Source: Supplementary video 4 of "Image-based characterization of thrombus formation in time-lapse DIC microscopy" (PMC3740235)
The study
The authors injure the wall of the caudal aorta of living, anaesthetised 3-4 day old zebrafish larvae with a laser pulse, film the vessel, and develop software that outlines the thrombus and the aorta from differences in motion.

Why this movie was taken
It is a tracking test comparing the software with manual outlines. It is probably sequence 4 of four, but the caption does not say. Genotype is not stated. Imaging is label-free DIC (40x water objective, 25 frames per second). The analysed field is about 110 by 70 µm. After a title card, the top left panel shows the manual outlines ("Ground truth") and the bottom left the software outlines ("Estimated"). Green marks the thrombus, red the aortic vessel; these are drawn lines, not fluorescence. The right panel plots both surface areas over time, with solid and broken curves that the legend does not explain. No clock or scale bar is visible in the frames supplied.

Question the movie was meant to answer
How do the thrombus and aortic areas behave over time after injury, and how closely do the software outlines match the manual ones?

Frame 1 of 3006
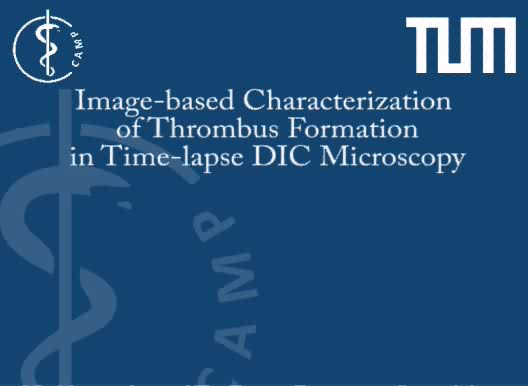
The system is the caudal aorta of a 3-4 day old zebrafish larva, which carries pulsatile blood from the heart toward the tail. A thin endothelial tube encloses plasma, nucleated red cells and thrombocytes, the nucleated fish counterparts of platelets. Intact endothelium normally keeps these cells from sticking, so they stream past.

A laser pulse to the wall should break that barrier. From other work in zebrafish and mammals, exposed matrix and von Willebrand factor capture thrombocytes, which activate and recruit more through integrin-bound fibrinogen, while tissue factor drives thrombin production and fibrin stabilises the mass. Arterial flow both delivers new cells and shears loose ones away, so thrombus area should reflect the balance of capture and loss. Aortic area may also change through wall pulsation, altered pressure or vessel tone.

DIC shows refractive-index gradients, so thrombocytes, fibrin and trapped red cells will not be separable by marker; the software relies on a clot moving differently from flowing blood and surrounding tissue. Outlined area is also a two-dimensional measure, not clot volume.

The state of the vessel is still unknown, because this frame is only the title card: no aorta, blood flow, injury or thrombus is visible yet.

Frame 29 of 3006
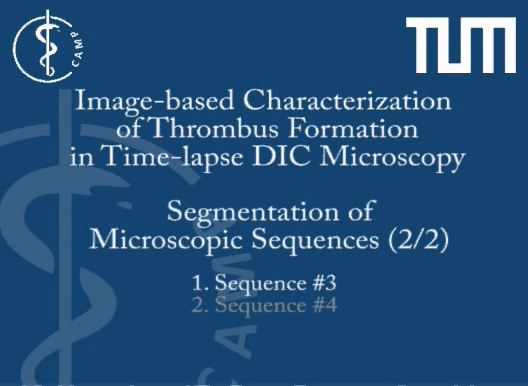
No aorta, blood cell or thrombus has been shown yet, so the vessel's response to injury is still unknown. The title card does change how the later biology should be read: it lists two recordings, sequences 3 and 4, and leaves sequence 3 highlighted while sequence 4 is dimmed, so sequence 3 probably comes first. This corrects the background's guess that the movie is sequence 4 alone.

The two sequences are probably separate injuries, perhaps in different larvae, though the card does not say. Each thrombus would then have its own balance of thrombocyte capture, fibrin stabilisation and loss to flow, set by wound size, local shear and the animal's clotting capacity. An abrupt change in thrombus or aortic area where the recordings switch should therefore not be taken for embolisation or a vessel-tone response.

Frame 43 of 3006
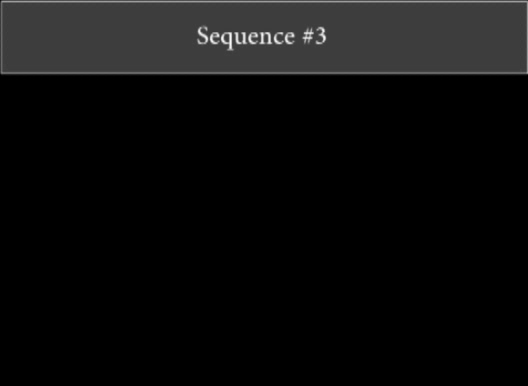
The aorta, its blood and any thrombus are still out of view, so nothing can yet be said about how this vessel responds to injury. A heading now names sequence 3 over an otherwise empty field, which supports the earlier reading that sequence 3 comes first; the next vessel shown should belong to that recording.

The blank field is an editing gap, not stopped circulation or an occluded vessel. Nor does it mark the moment of wounding: the recording may open before the laser pulse, or after thrombocytes have already begun to adhere. In other zebrafish laser-injury work, thrombocytes attach within seconds to tens of seconds, so the first vessel image needs checking for an existing wall-bound mass before its thrombus area is taken as a starting value of zero.

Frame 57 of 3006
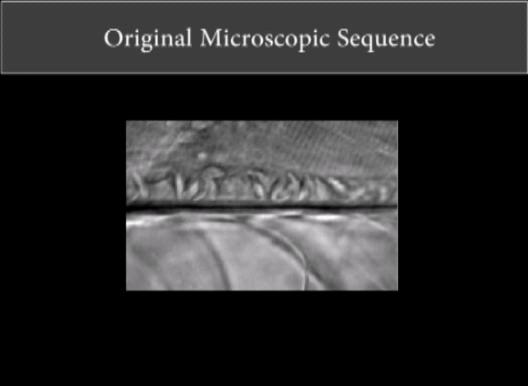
The aorta is now in view and its lumen is open, carrying many red cells with no obvious wall-bound plug. It runs as a channel about 13 µm wide, if this view spans the stated 110 µm, along the notochord, whose large vacuolated cells meet at curved membranes beneath a sharply refractile sheath. Striated trunk muscle lies on the opposite side. Since the aorta normally sits just ventral to the notochord, the larva's ventral side is probably uppermost here.

The slender, tilted bodies spanning the lumen are probably nucleated red cells, flattened ellipsoids seen partly edge-on. A domed profile at the wall away from the notochord could be a passing cell, a bulging endothelial cell or an early adherent thrombocyte; only its persistence while others move on would suggest adhesion.

The interval reveals the vessel rather than a response, so flow, the laser hit and a zero starting thrombus area remain unconfirmed.

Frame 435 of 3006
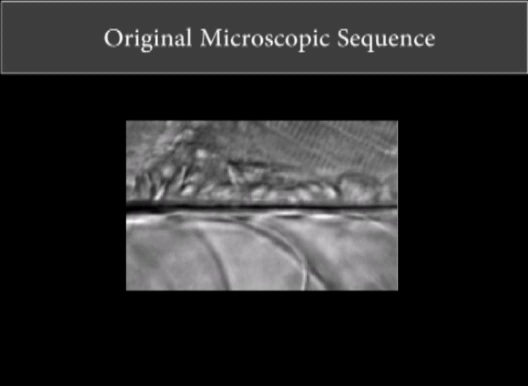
The aorta has probably begun forming a wall-attached thrombus on the side away from the notochord, while its lumen still carries blood cells. Early on, red cells span most of the vessel. Later, a local stretch of that wall becomes irregular, and by the end cells lie in a narrower lane against the notochord side beneath an angular mass. The notochord membranes stay in place, arguing against a shift of the larva or focus.

The narrowing fluctuates before the final mass appears, so cell passage and the heartbeat phase probably contribute. Thrombocytes sticking to exposed matrix are the likely core, perhaps with trapped red cells; local wall contraction or endothelial swelling could also narrow the channel. Red cells repeatedly stack beside the narrowing, suggesting crowding, but flow direction is unresolved. The earlier dome did not persist in shape, so it was probably a passing cell. The laser hit itself is not identifiable, although tissue beside the wall darkens and coarsens.

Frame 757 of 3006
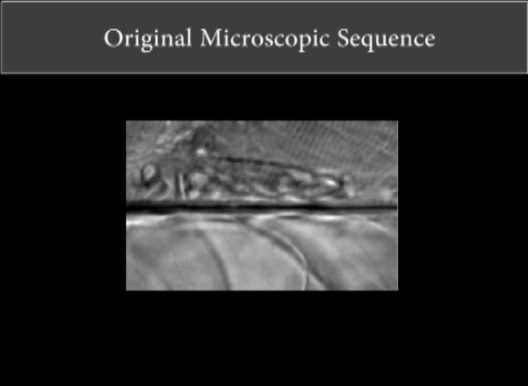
The thrombus is probably lengthening along the wall away from the notochord, as captured cells pack into a wedge that leaves only a narrow lane beside the notochord. The angular mass becomes a tapered aggregate beneath a sharp boundary that holds its position from the middle of the interval. The wall-side part of the wedge falls almost still, while cells keep moving in a layer about 7 µm deep beside the notochord, down from roughly 12 µm when the vessel was open. Red cells repeatedly stack at the wedge's broad end, and its taper points the other way. This suggests flow toward the tapered end, with cells crowding upstream and the aggregate stretched downstream by shear, though no single cell can be followed.

At the end, cells form a compact, blunt-tipped group and the vessel beyond is almost empty. Cell movement beyond the wedge stays as strong as before it formed, so this is probably a heartbeat-phase gap rather than near-occlusion. Thrombocyte adhesion and fibrin probably hold the still core; the moving layer over it is more likely detained or passing red cells. The coarse tissue and refractile spot at the broad end persist, so they may mark the wound.

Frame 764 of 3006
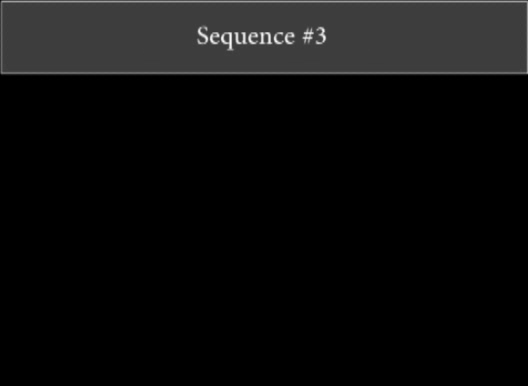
The vessel's response can't be followed further here, because the unannotated recording has ended with the wedge of cells still against the wall and the sequence 3 heading has returned over an empty field. The aggregate's disappearance is an edit, not embolisation or fibrin breakdown. Since the recording stops with the lumen crowded, it does not show whether the thrombus had reached a balance between capture and shear loss, or whether the sparse vessel beyond it would have refilled.

The same injury will probably be replayed with the manual and software outlines. If so, an open lumen at the restart would be the earlier state of this aorta, not recovery. The replay could help settle how much of the wedge is firmly held: detained red cells that still jostle with each heartbeat should be harder to assign to the thrombus than a stationary thrombocyte-rich core, so the two outlines may disagree most there.

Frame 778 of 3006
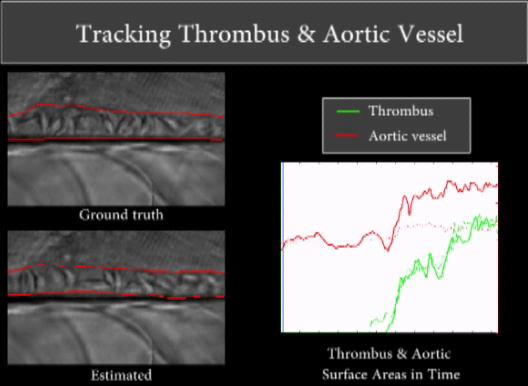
The aorta is back in its open state before the thrombus: red cells span the lumen and both methods outline only the vessel, so this is the replay rather than recovery. The plot scores zero thrombus at the start, settling the earlier doubt about the baseline.

The plotted course, which the replay has yet to reach, has thrombus area appearing a little before or near mid-recording, rising steeply, wavering, then climbing again to a fluctuating plateau. That fits the wall mass seen earlier. Rapid capture of thrombocytes and red cells, then partial loss or rearrangement before further accumulation, is a plausible cause.

Only one aortic curve is clear at first. It wavers, then jumps as the thrombus grows, while a second, broken curve that becomes distinct at about 40% of the recording stays nearly level. Vessel distension is therefore uncertain; clot or injured tissue counted as lumen could explain the jump. Cells in the manual panel look still while those in the software panel rearrange, probably because the manual image is held, not because flow has stopped.

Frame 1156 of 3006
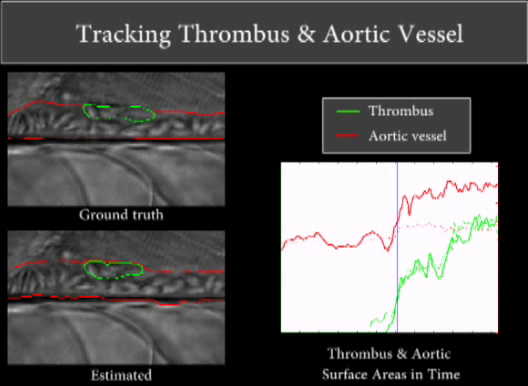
A thrombus nucleates on the aortic wall away from the notochord, then lengthens rapidly along it. The manual tracing first marks a patch about 14 µm long while the software marks none; the software picks up the clot only once the manual outline exceeds 20 µm. The clot then reaches roughly 37 µm manually and 30 µm by software, if the panel spans 110 µm. Spreading further along the wall than into the lumen fits capture on injured endothelium, with thrombocytes probably adhering to one another and shear drawing the mass downstream. Red cells still occupy the remaining lane. Tissue outside the wall coarsens before the first tracing, so injury probably preceded it.

The broken thrombus curve starts earlier, matching the manual tracing, so solid curves are probably software. The manual aortic area stays nearly level, arguing against marked distension. The methods disagree about the nascent patch and the downstream tip, where loose cells are hardest to assign. The manual image is refreshed only every seven or eight frames, so brief stillness there says nothing about flow. Red cells also stacked before any thrombus was traced, weakening stacking as a sign of obstruction.

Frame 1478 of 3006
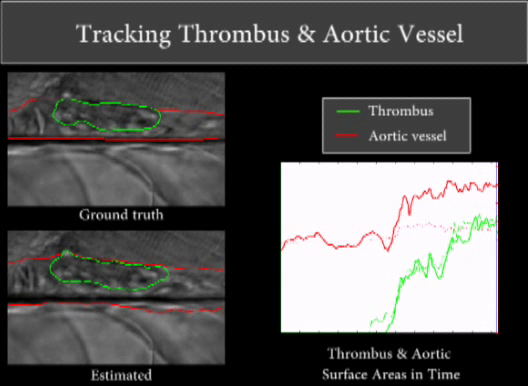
The thrombus now occupies about two-thirds of the lumen's depth, and its growth slows toward a fluctuating plateau. It first elongates quickly along the injured wall, from about 30 to 55 µm by software, while its upstream end extends back to the refractile spot, which stays fixed and probably marks the wound or attachment site. Area then wavers before a second climb, in which the clot both lengthens, to about 65-70 µm, and thickens. Finally the downstream tip retreats, leaving 55-60 µm, while mean thickness rises to about 12 µm and the upstream end becomes blunt. This fits continued capture at the upstream face and shear loss or rearrangement of loose cells downstream; no detached fragment can be followed.

A lane about 5 µm deep by manual outline, and nearer 10 µm by software, remains beside the notochord. Cells keep moving there and through the outer 4 µm or so of the traced clot, whereas its wall side is almost still. The vessel is therefore not occluded, and the clot probably has a loose surface over a firmer core.

The aorta shows no marked distension: the manual outline stays nearly level, whereas the software boundary drops into the notochord sheath. This probably explains much of its area jump, rather than clot counted as lumen. Thrombus estimates remain much closer.

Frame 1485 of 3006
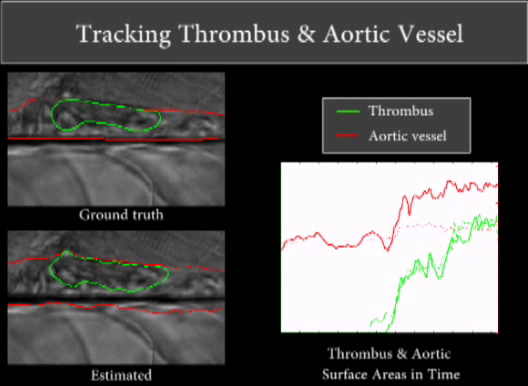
The thrombus stays anchored along the injured wall while its luminal face reshapes, so its outer layer is probably loose and the core firm. The wall-side edge, both ends and the refractile wound spot barely move. The manual outline bulges about 3 µm at the upstream end and retreats about 4 µm mid-clot, and the software draws a shallower notch. Red cells nudging past or briefly lodging there with each heartbeat could explain this, as could uncertain tracing. The change is too brief to call growth or embolisation.

Cells now fill the aorta beyond the tip, which looked sparse a moment ago. This supports a pulse-related gap rather than occlusion, with blood probably still passing along the notochord-side lane, though no single cell can be followed through it.

The plot has reached its end, so sequence 3 closes on a fluctuating thrombus plateau without visible dissolution. The two areas appear to use separate axes, so their curves meeting does not mean that clot fills the vessel.

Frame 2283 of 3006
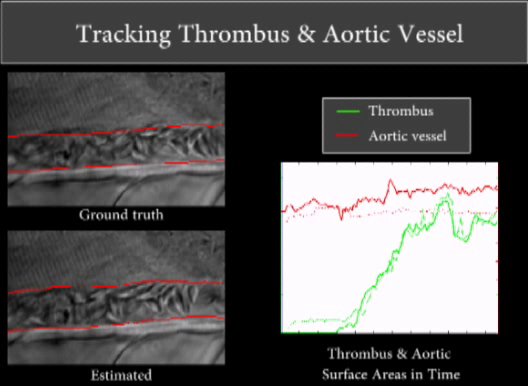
A second aorta builds a wall thrombus from an open start, and a heading confirms this is sequence 4, a different injury with new notochord membranes and muscle pattern. Red cells first pack the lumen; soon a few lodge in a pocket at the wall away from the notochord and stay while others change. The mass then spreads along that wall as a wedge whose wall side falls nearly still, while cells keep moving beside the notochord to the end. Its far tip is abruptly cleared late on and partly refills. A blurred band of moving cells crossing the notochord, probably an intersegmental vessel, stops moving about 60% of the way through and does not resume, although aortic flow continues. The clot may have blocked or depressurised that branch; plasma flow without cells is also possible.

The annotated replay has just begun, so the open lumen, about 18 µm deep by manual outline and 20 µm by software, is the earlier state, not clearance. The plot gives a small manual thrombus area soon after the start and zero by software until about a quarter of the recording. Both then climb, peak, fall by roughly 30% and partly recover, which fits the tip loss: shear probably stripped a poorly bound portion before recapture. Aortic area changes little by comparison.

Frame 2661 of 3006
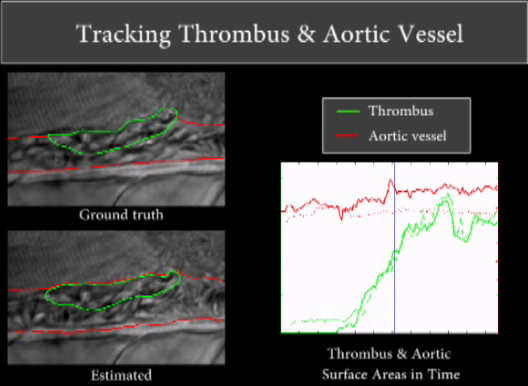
The thrombus has passed from a slow wound-plugging phase into rapid growth along the aortic wall away from the notochord. Tissue beyond that wall coarsens just before or as the first patch is traced, so the laser probably struck early in this interval. The patch initially stays about 18-19 µm long and fills a pocket beyond the original wall line, suggesting that cells lodged in the breach. The software, which draws a straighter wall, misses it at first.

The clot then lengthens to roughly 25, 42 and 66 µm. Its wound-side end stays fixed while the other advances and thickens to about 11 µm, probably downstream, though flow direction is unproven. Activated thrombocytes recruiting neighbours, with thrombin reinforcing the mass, could explain the lag and acceleration, but trapped red cells may contribute.

A cell-filled lane of at least 7 µm remains at the thickest point. The manual aortic area stays nearly level while the software curve briefly spikes, so marked distension is unlikely. The thrombus outlines now agree closely.

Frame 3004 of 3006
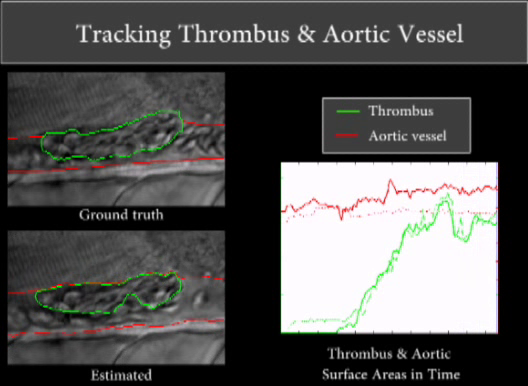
The thrombus reaches a turning point where loss briefly outpaces capture, and the loss falls at its free tip. Its wound-side end stays anchored while the tip creeps along the wall, then surges. The manual outline lengthens from about 65 to 88 µm, and the software's runs off the field, so peak area may be underestimated. The tip then retreats over 25 µm, abruptly by manual outline, and advances and retreats again before settling near 72 µm.

Because the anchored part keeps its thickness, compaction looks less likely to explain the roughly 30% fall than loose thrombocytes and red cells leaving a firmer, probably fibrin-bound core. No departing fragment is visible, but cells in the outer 5 µm of the traced clot keep moving while its wall side is almost still.

The probable intersegmental vessel crossing the notochord loses its moving cells when the clot is nearly 80 µm long, and they do not return. Flow in the aorta continues beside the notochord, in a lane about 5 µm deep manually and 9 µm by software, so occlusion is incomplete. Red cells repeatedly stack at the wound end, supporting flow toward the free tip. Manual aortic area stays nearly level. The software's final mid-clot notch is absent manually, partly perhaps because the manual image lags by up to seven frames. The recording ends before stability or dissolution can be judged.

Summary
The larval caudal aorta answers wall injury by building a thrombus. Thrombocytes probably adhere to exposed wall, trap red cells and become reinforced by fibrin, while flow supplies new cells and strips loose ones; no marker separates these components.

In sequence 3, the aorta opens packed with red cells (frame 57), and a wall mass narrows the moving layer from about 12 to 7 µm by frame 757. In the replay, which starts without thrombus (778), the clot appears about 40% through by manual outline, lengthens by 1156, wavers, lengthens again, then thickens as its tip retreats to a fluctuating plateau (1478-1485).

In sequence 4, a different aorta starts open. A small patch persists at the wound, then the clot lengthens rapidly along the wall, seen first unannotated (1537-2268) and again in the replay (2283-3004). Its area peaks, falls by roughly 30% and partly recovers. A small vessel crossing the notochord stops carrying moving cells as the clot grows. Neither clot visibly dissolves or occludes its aorta: cells keep moving beside the notochord to the end of both.

Frame numbers give order only; without a clock, biological durations and the laser's exact moment are unknown.

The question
The movie answers this partly. Thrombus area rises steeply after a small or absent start, then plateaus in sequence 3 (1156-1485) or peaks, drops and partly recovers in sequence 4 (2661-3004). Manual aortic area stays nearly level in both, so marked distension is unlikely.

Thrombus outlines agree well once the clot is established. The software misses early patches, detecting them at about 49% versus 41% of sequence 3, and 25% versus 3% of sequence 4. Aortic agreement is weaker: in sequence 3 the software boundary drops into the notochord sheath (1485), inflating area. Solid curves are probably software; two recordings, an unexplained legend and a manual image refreshed only every seven or eight frames limit precision.

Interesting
First, the sequence 4 patch stays about 20 µm long before growing rapidly (2305-2661); sequence 3 shows a shorter lag. It could be the time needed for thrombin generation and thrombocyte activation. The delay is clear in the manual tracing; its cause is a guess. Imaging labelled thrombocytes (cd41:GFP) with a fibrin reporter, with and without thrombin inhibition, would test it.

Second, the wound-side end stays anchored while the free tip advances, retreats and partly regrows (2661-3004), and in both clots the outer 4-5 µm keeps moving over a nearly still wall side. This suggests a firm core with a loose surface and tail. I am moderately confident about tip loss, less so about composition or flow direction. After venous laser injury, fibrinogen-deficient larvae shed clumps of thrombocytes that had first adhered (PMC7826895), so cell tracking in such larvae could show whether fibrin determines which part survives here.

Third, in sequence 4 the probable intersegmental vessel falls still at about 60% of the recording (near 1993, and again in the replay), whereas its counterpart in sequence 3 keeps moving. A clot that leaves the aorta open may still starve a branch, by covering its mouth or lowering pressure. The stop is clear; the vessel's identity and the cause are not, and cell-free plasma might still flow. Focusing on the branch, with a plasma tracer and labelled endothelium, would test this.

